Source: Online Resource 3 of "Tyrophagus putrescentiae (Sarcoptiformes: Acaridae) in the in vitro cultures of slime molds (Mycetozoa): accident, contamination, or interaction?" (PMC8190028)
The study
The authors grow slime molds on filter paper in Petri dishes, fed with oat flour or flakes, at 19–21 °C in the dark. The mite Tyrophagus putrescentiae appeared in old cultures, probably brought in with the oats. They document how the mites relate to different slime mold species and life-cycle stages.

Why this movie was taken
It covers one stage, the aethalium (complex fruiting body, which bears spores) of Fuligo septica; a title card opens the file. It was filmed with a Nikon D7000 camera on an operating microscope and edited afterwards. There is no stain or fluorescent marker; colours are natural. In the paper, yellow goes with live plasmodium or sclerotium, orange with dead or decaying plasmodium, brown/black with spores, white with flour. Mature mites are at most about 500–750 µm long. Frame interval, playback speed, culture age and scale are not stated; many frames are repeats.

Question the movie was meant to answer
Are mites present on or around the aethalium, where are they, and what do they do there?

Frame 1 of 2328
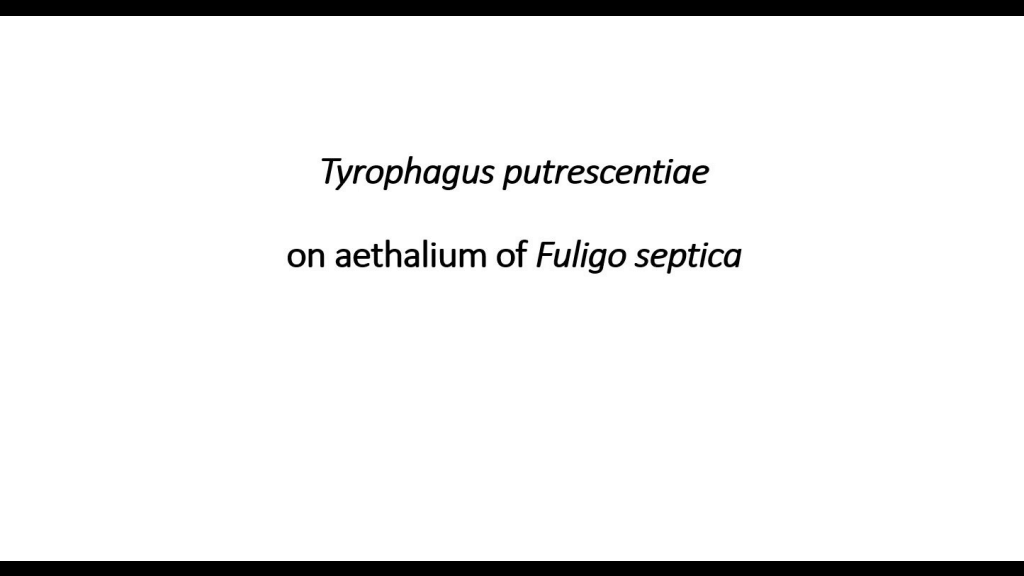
The system pairs a mite with a slime mold that has finished growing. Fuligo septica feeds as a plasmodium, a single multinucleate cell that crawls by cytoplasmic streaming and engulfs microbes and food particles. When it fruits, it heaps up into an aethalium: its nuclei are parcelled into dark, thick-walled spores, held among a network of threads (capillitium) under a brittle, lime-rich crust, the cortex. From then on the slime mold cannot crawl away or engulf anything, so its protection is passive, resting on the crust and the spore walls.

Tyrophagus putrescentiae is a soft-bodied mite that, in other settings, eats stored grain products and fungi, cutting food with pincer-like chelicerae. An aethalium could offer it spores, leftover plasmodial material, microbes growing on the surface, or merely shelter, while oat flour nearby is a competing food. Mites could destroy spores by digesting them or spread them on their bodies and in faeces. The movie asks whether mites are there, which part they occupy and what they do; walking over the aethalium would not by itself prove feeding.

This frame is only the title naming the two species, so neither organism's state can be judged yet.

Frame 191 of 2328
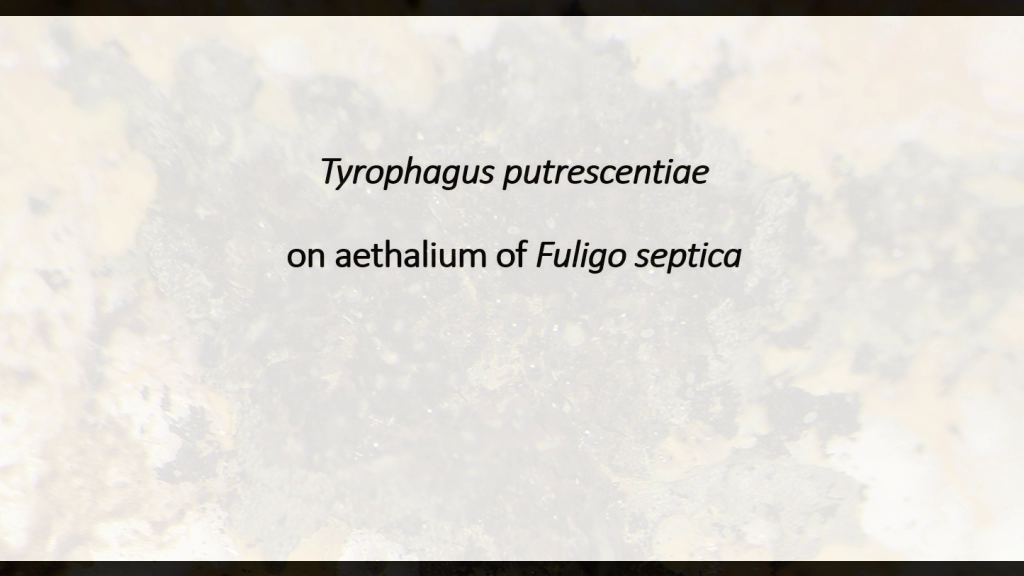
The aethalium first appears here with its spore mass apparently open to the outside. A broad dark area, the shade that goes with spores in this study, lies between pale, lumpy patches that are probably remaining cortex, although oat flour or dried plasmodial residue could look similar. If that reading is right, the crust has broken or worn away, and the spores have lost their outer cover, leaving only their own walls as protection. The crust is brittle and breaks up with age, so this gap need not be the work of mites.

An open spore mass would let a mite walk straight in among spores and capillitial threads. Small pale ovals and glinting specks are scattered over the dark area; some could be mites or their eggs, others crust flakes or lime granules. The scene is still fading in through the title, so neither their identity nor any movement can be judged yet.

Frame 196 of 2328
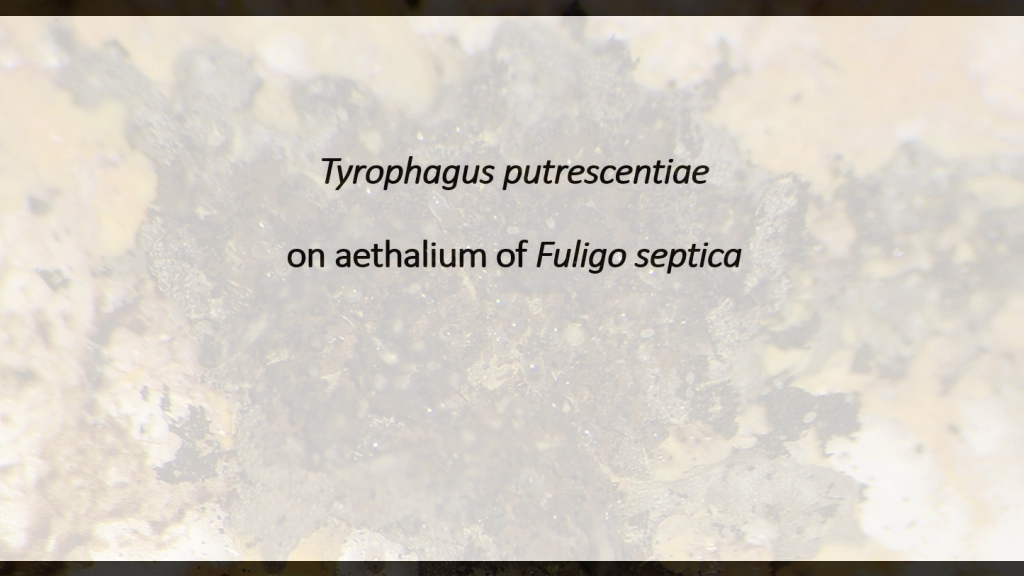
Mites are probably already inside the exposed spore mass rather than only around its rim. As the title fades, several of the glinting specks turn out to sit on translucent, rounded to elongate bodies, some clustered by a pale flake in the dark area. A single sharp glint on a clear, convex body fits *Tyrophagus*, whose thin, smooth, unpigmented cuticle lets the body contents show through; lime granules or crust flakes would more likely look opaque and rough. Legs and mouthparts cannot be made out, so droplets or shed skins remain possible.

Smaller, duller ovals lie among them and could be eggs. If so, mites would be breeding here as well as visiting, but shape alone does not settle it.

None of these bodies has shifted between the two frames. The interval is too short, and repeated frames too common, to tell resting mites from dead ones, and nothing yet shows feeding.

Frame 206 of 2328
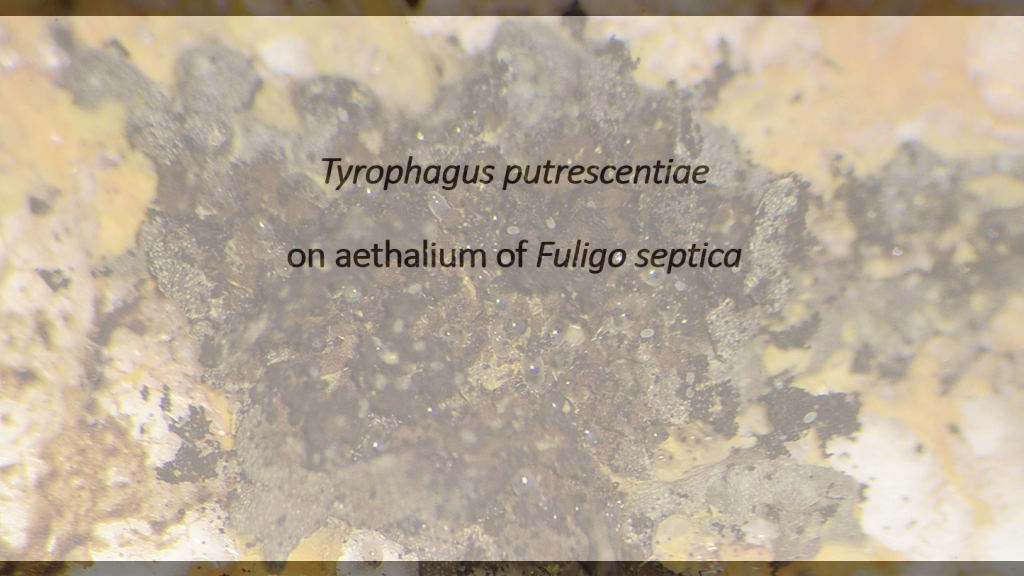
The mites, if these bodies are mites, stay put through this interval. The translucent body beside the pale flake and the elongate one farther up the spore mass hold the same place and posture as the title thins. Rest, quiet feeding or death would all fit, and so would a held still image.

The setting is clearer. The lumps around the spores now have the tints this study links to plasmodium, living or decaying, with paler areas that may be flour. My cortex reading is therefore less secure, although *Fuligo* cortex can keep the plasmodium's pigment. If some of this is unconverted plasmodium, mites at the spore edge would have softer food than walled spores within reach.

The egg reading gains a little: several ovals are smooth, matte and alike in size, less than half the length of the larger bodies, as expected for *Tyrophagus* eggs. One lies on an outlying dark patch, so laying may extend beyond the main spore mass.

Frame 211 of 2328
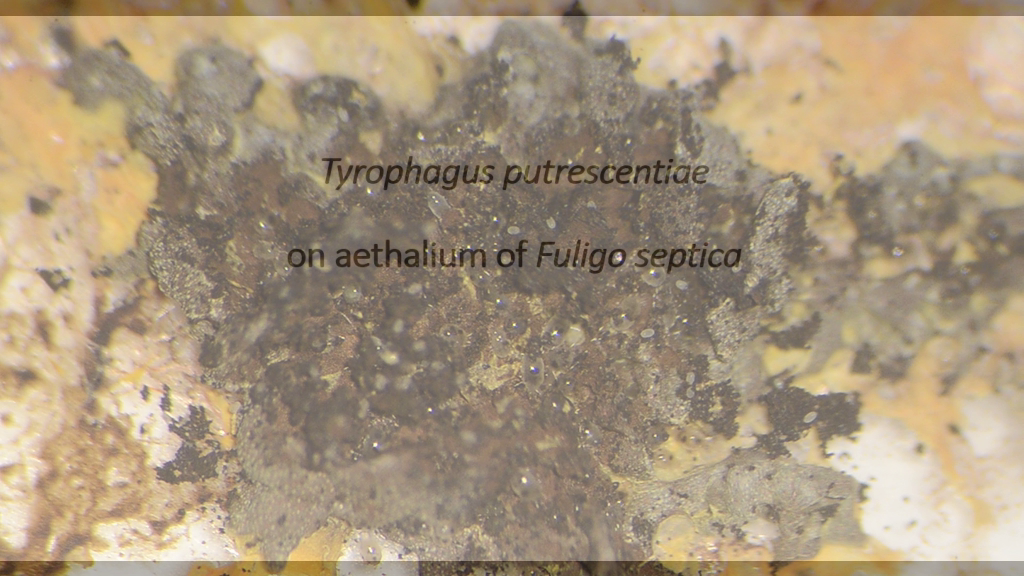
The mites still do not visibly move: the translucent bodies by the pale flake, and the elongate one farther up the spore mass, keep their places and postures, so this short interval cannot separate rest from death or a repeated image.

The clearing view adds a hint about diet. Dark spots lie within the outline of a rounded, clear body left of the flake, and a dark centre shows in the elongate one to its right. In *Tyrophagus*, food boluses show through the thin body wall, so these could be gut contents, possibly including swallowed spores. But a clear body also lets the spore mass beneath show through, and a water droplet would do the same, so feeding remains unproven.

One small pale oval near the upper mite looks notched at one end, unlike its smooth neighbour. It might be a hatched eggshell, which would mean the mites had been here long enough for embryos to develop, but at this resolution that is only a guess.

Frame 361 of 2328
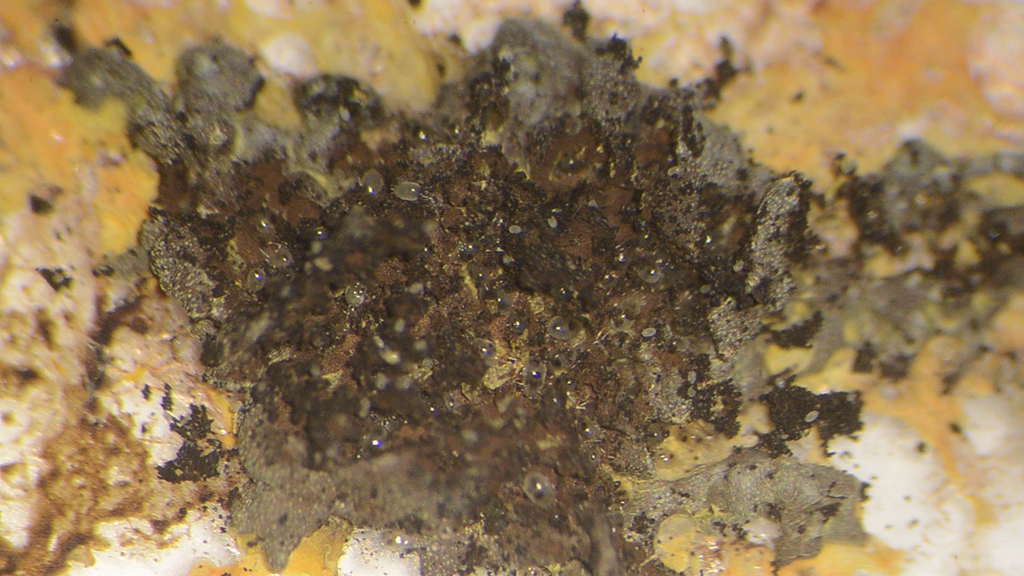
The aethalium holds live mites, and they shift what lies around them. The elongate mite in the upper spore mass pivots from steeply oblique to nearly level and creeps sideways, about one body length in all, against fixed surroundings; fine streaks round its margin fit legs and setae. The larger oval body beside it stays still, as a quiescent nymph or dead mite would. Near the left edge two mites jostle, and their dark inner spots travel with them, so these are not spores seen from beneath. Acarid mites that have not eaten coloured food are transparent and food boluses show inside them (PMC3014745), so these are probably meals, of unknown content.

Most smooth ovals stay fixed, as glued eggs would. One beside a mite in the right half of the spores does not: it shifts, turns and loses its smooth outline while jointed streaks, probably legs, reach it. It could be an egg, an eggshell or a food grain being handled.

A spore clump about the size of a mite also slides over the left part of the pale flake, probably pushed from below. The mites therefore stir loose spores, though no spore is seen eaten.

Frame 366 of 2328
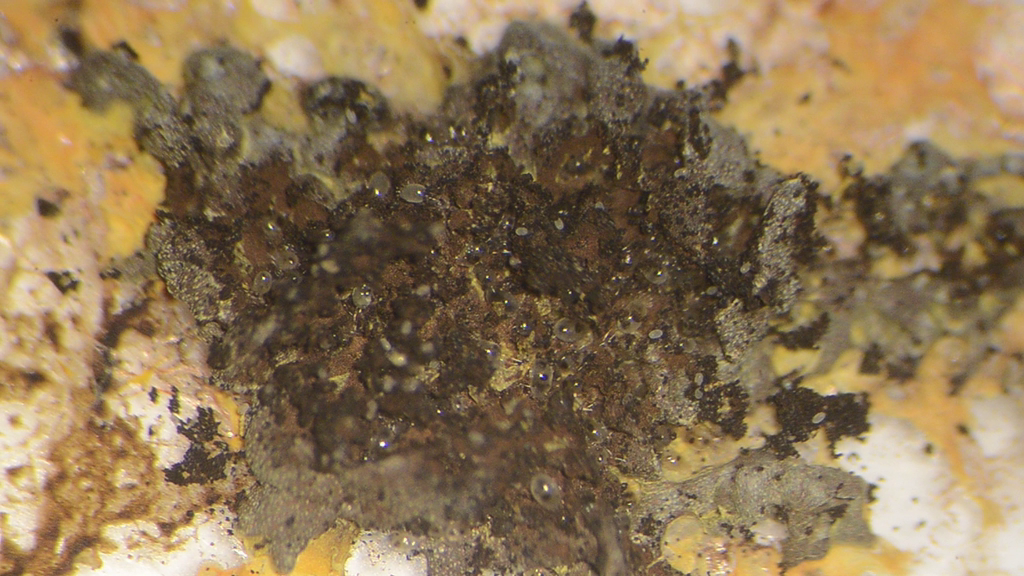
The mites make little or no headway over this short interval. Nearly all of the apparent displacement is shared by the aethalium, the surrounding plasmodial material and the small ovals, so the specimen or camera was nudged, and walking cannot be inferred from it. The two upper mites and the rounded body by the pale flake keep almost the same places among their spore-mass neighbours.

The possible exception is the mite near the left edge of the spore mass. Fine pale streaks beside its body, which could be the long setae typical of *Tyrophagus* or its legs, are no longer distinct, and its outline looks changed, while the mite next to it keeps its shape. It has probably turned or shifted its limbs in place, although light catching the hairs differently could do the same. That would fit an animal probing among spores and threads, but feeding remains unseen.

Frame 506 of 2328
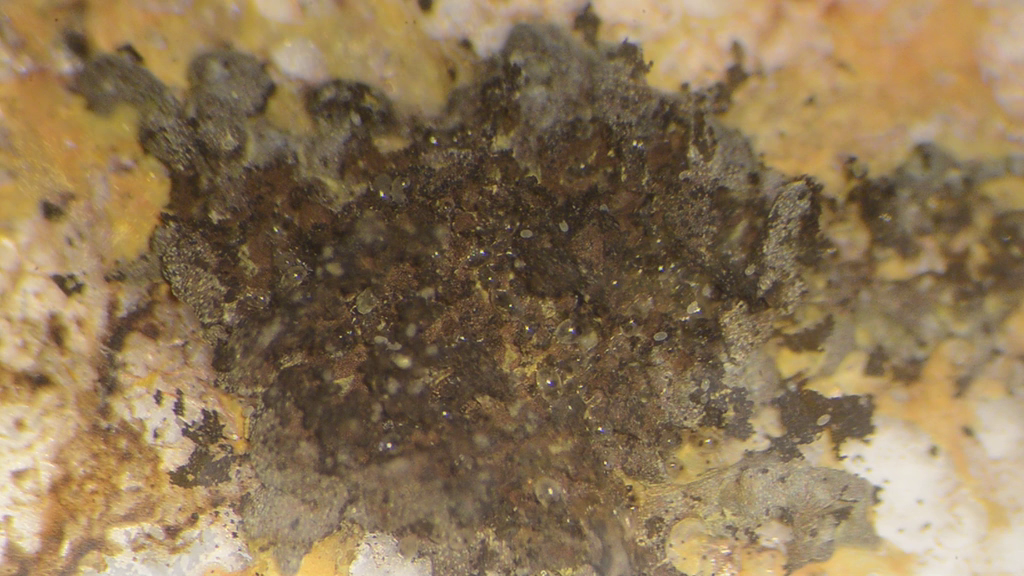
The mites keep working within the spore mass, and one pair of small objects is probably being handled. In the right half, a smooth egg-sized oval is turned from level to upright by the front end of a translucent body, where a pale finger-like part reaches it; it later shrinks to an irregular outline, and a second pale piece lies against it. This would fit a mite feeding on an egg, eggshell or food grain, but its mouthparts are not resolved and the oval's identity is not certain. Other ovals, including the one on the outlying dark patch, do not move.

The elongate mite in the upper spore mass reaches the motionless oval body beside it and noses down against it, while the two near the left edge sink from view among the spores. Mites are not confined to spores: translucent bodies with dark inner spots also sit on a small lump tinted like leftover plasmodium at the edge of the spore mass, in place throughout the interval. They could be resting there or feeding on the residue.

The spore clump moves farther across the pale flake, so loose spore material is still being shifted. The haze at the end is a dissolve, so bodies changing there are neither arrivals nor departures.

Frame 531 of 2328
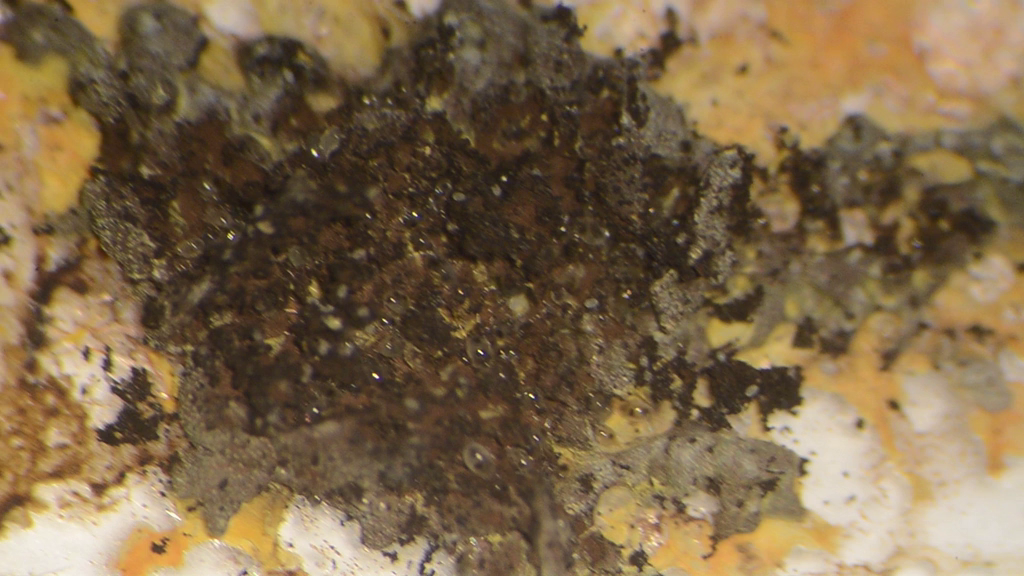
The aethalium has changed a little between two takes, while several mites still hold their former places. The view dissolves to another take with a camera jolt, and the time skipped is unknown, so walking speed cannot be read. Against shared landmarks, the large clear body low in the spores lies exactly where it lay before, and the elongate mite is still beside the motionless oval body in the upper spore mass. The mite that sat against a pale lump near the centre has left it bare. In the right half, the oval that was being handled is reduced to a dull, irregular scrap, as an opened egg or a grain partly eaten would be, although that loss was not itself filmed.

Loose material has moved too. The dark spore clump now covers most of the pale flake, and dark granules lie where a narrow pale bridge of residue crossed beside the outlying patch. Mites shoving spores about would explain this better than growth, since the spores are finished structures, but the bridge could be buried or gone. The oval on the outlying patch keeps its exact place, as a glued egg would, and the larger crust remnants keep their outlines.

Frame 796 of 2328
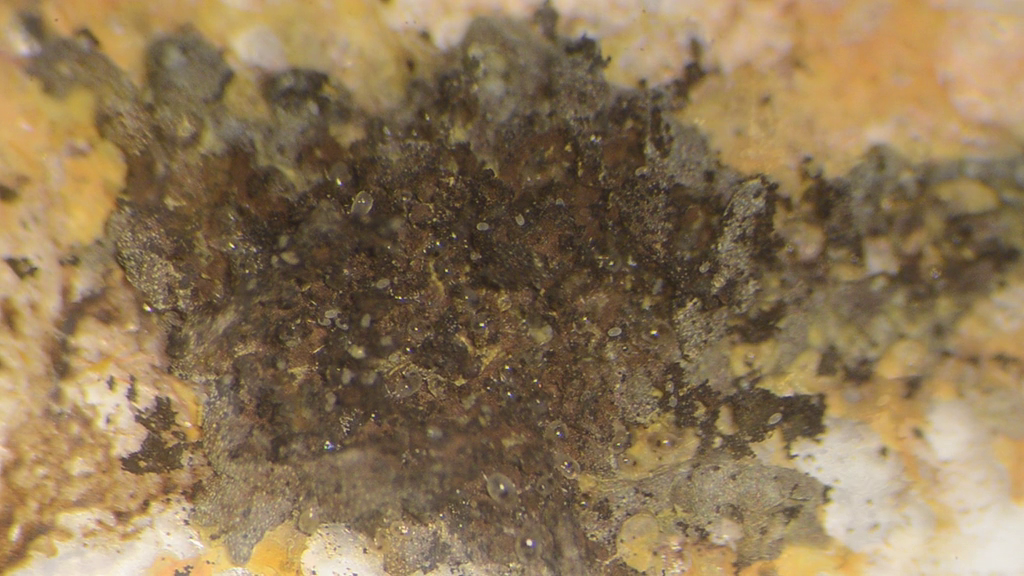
The mites walk, turn and surface within the take, and some displace small objects as they go. The elongate mite in the upper spore mass is clear from the start: it swings round from level to upright with its legs showing, then walks about one body length away from the motionless oval body it had been touching. In the right half, a large clear mite rises into view beside a fixed oval and settles next to the crust. In the side lobe, one glint holds its place and then lies farther out, while another appears beside a pale lump, so small mites probably work that border too.

The left part of the spores shows that ovals and curved pale pieces are not always glued. A small group of them is pushed out of line, a pale chip beside it vanishes, and the pieces later lie in a new arrangement as glints pass close by. The curved ones look like collapsed eggshells or shed skins, and mites moving beneath are the likely cause. The oval on the outlying patch and two others stay fixed.

The large clear body low in the spores does not move, so rest, moulting or death remain possible. The final view is blended with the next take, so bodies first seen there are not arrivals.

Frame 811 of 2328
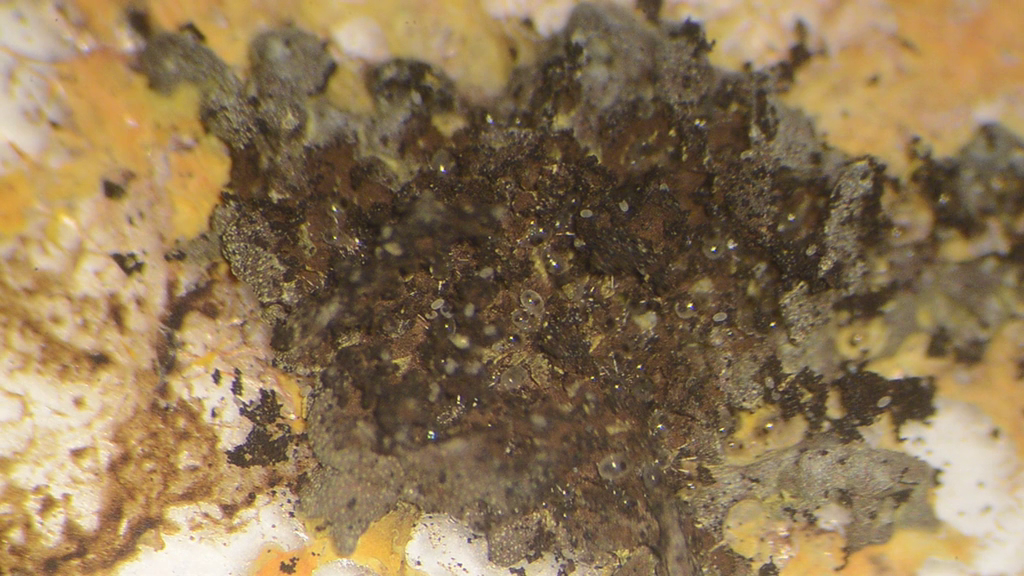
The mites have redistributed within the spore mass, and some of their probable eggs or eggshells have been moved with them. The view dissolves into another take of this aethalium with a shifted frame, so only positions relative to landmarks count, and no walking speed can be read. The elongate mite in the upper spore mass is no longer evident at its site. Two rounded, glinting bodies stand out near the centre, and others in the right half. Mites moving or surfacing among spores and threads would explain this, though sharper focus could also reveal bodies already there.

The isolated ovals, including the one on the outlying patch, keep their spacing, but the small group of ovals and curved pieces in the left spores lies differently, with a clear body beneath it. The large clear body low in the spores keeps its place but now lies more nearly level, so it has probably turned on the spot, which weakens the droplet and dead-mite readings. The crust remnants and larger spore patches keep their outlines, and feeding remains unseen.

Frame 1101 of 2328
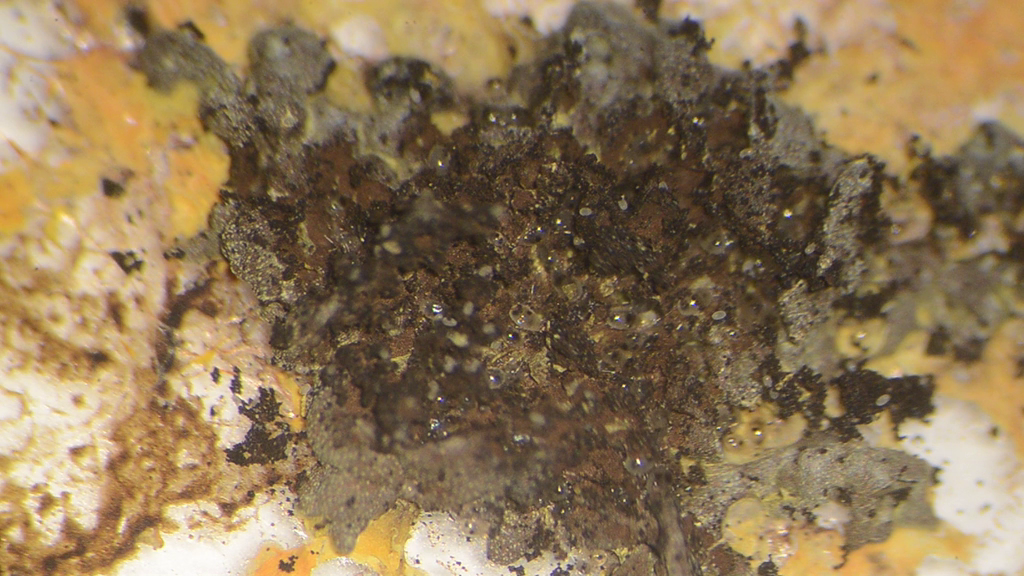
The mites remain active but local, and one makes a short sortie. In the upper right of the spore mass a mite emerges from a hollow beneath the crust, comes to its edge, turns so that its rounded body faces out, and then backs into the dark again. Going in and out of one hollow suggests that the crust and spores serve it as a shelter, and probably as a feeding place.

The large clear body low in the spores slides sideways by roughly three-quarters of a body length over the interval, its dark inner spot travelling with it, so it is a slow live mite that pauses for long spells. A second body sits close beside it throughout. Near the centre, one of two neighbouring mites leaves and the other stays, its two dark spots plain, probably gut contents.

In the left spores, the group of ovals and curved pieces is shifted again as a mite pushes up underneath and comes to lie on the spot. In the right half, another oval lies against a mite and changes outline. Loose eggs, shells or grains are thus moved by passing animals, whereas the isolated ovals and the one on the outlying patch stay put. No bite is visible.

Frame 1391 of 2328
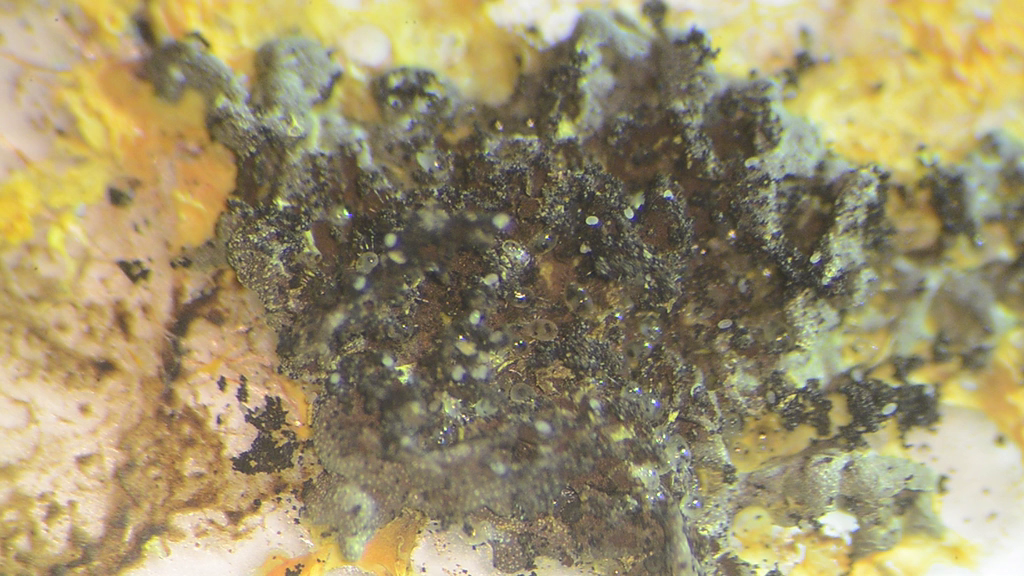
The mites keep surfacing through the spore mass. In the left spores a mite rises among the group of ovals and curved pieces and then stands over them almost without moving. In the right half a large clear mite comes fully into view with a dark spot inside it, its end close to two pale oval pieces, and a second clear body surfaces on their far side. The pieces end up closer together and more upright than at first, so the mites are probably handling or brushing them. They could be feeding on eggs or shells, guarding them or merely passing, and their mouthparts cannot be seen.

The view then dissolves slowly into another take under different light, after an unknown gap. The abrupt change in tint of plasmodial material and crust therefore does not mean revival or decay, and lost glints are not departures. In the new light the spores appear as coarse clumps with gaps between them, which would let soft-bodied mites slip in and out of sight. Several large mites lie close together at the lower margin beside the crust, and one near the left edge turns and creeps within reach of a pale oval.

Isolated ovals keep their places under both lights, which supports eggs. Many more stand out in the left half, probably revealed rather than newly laid.

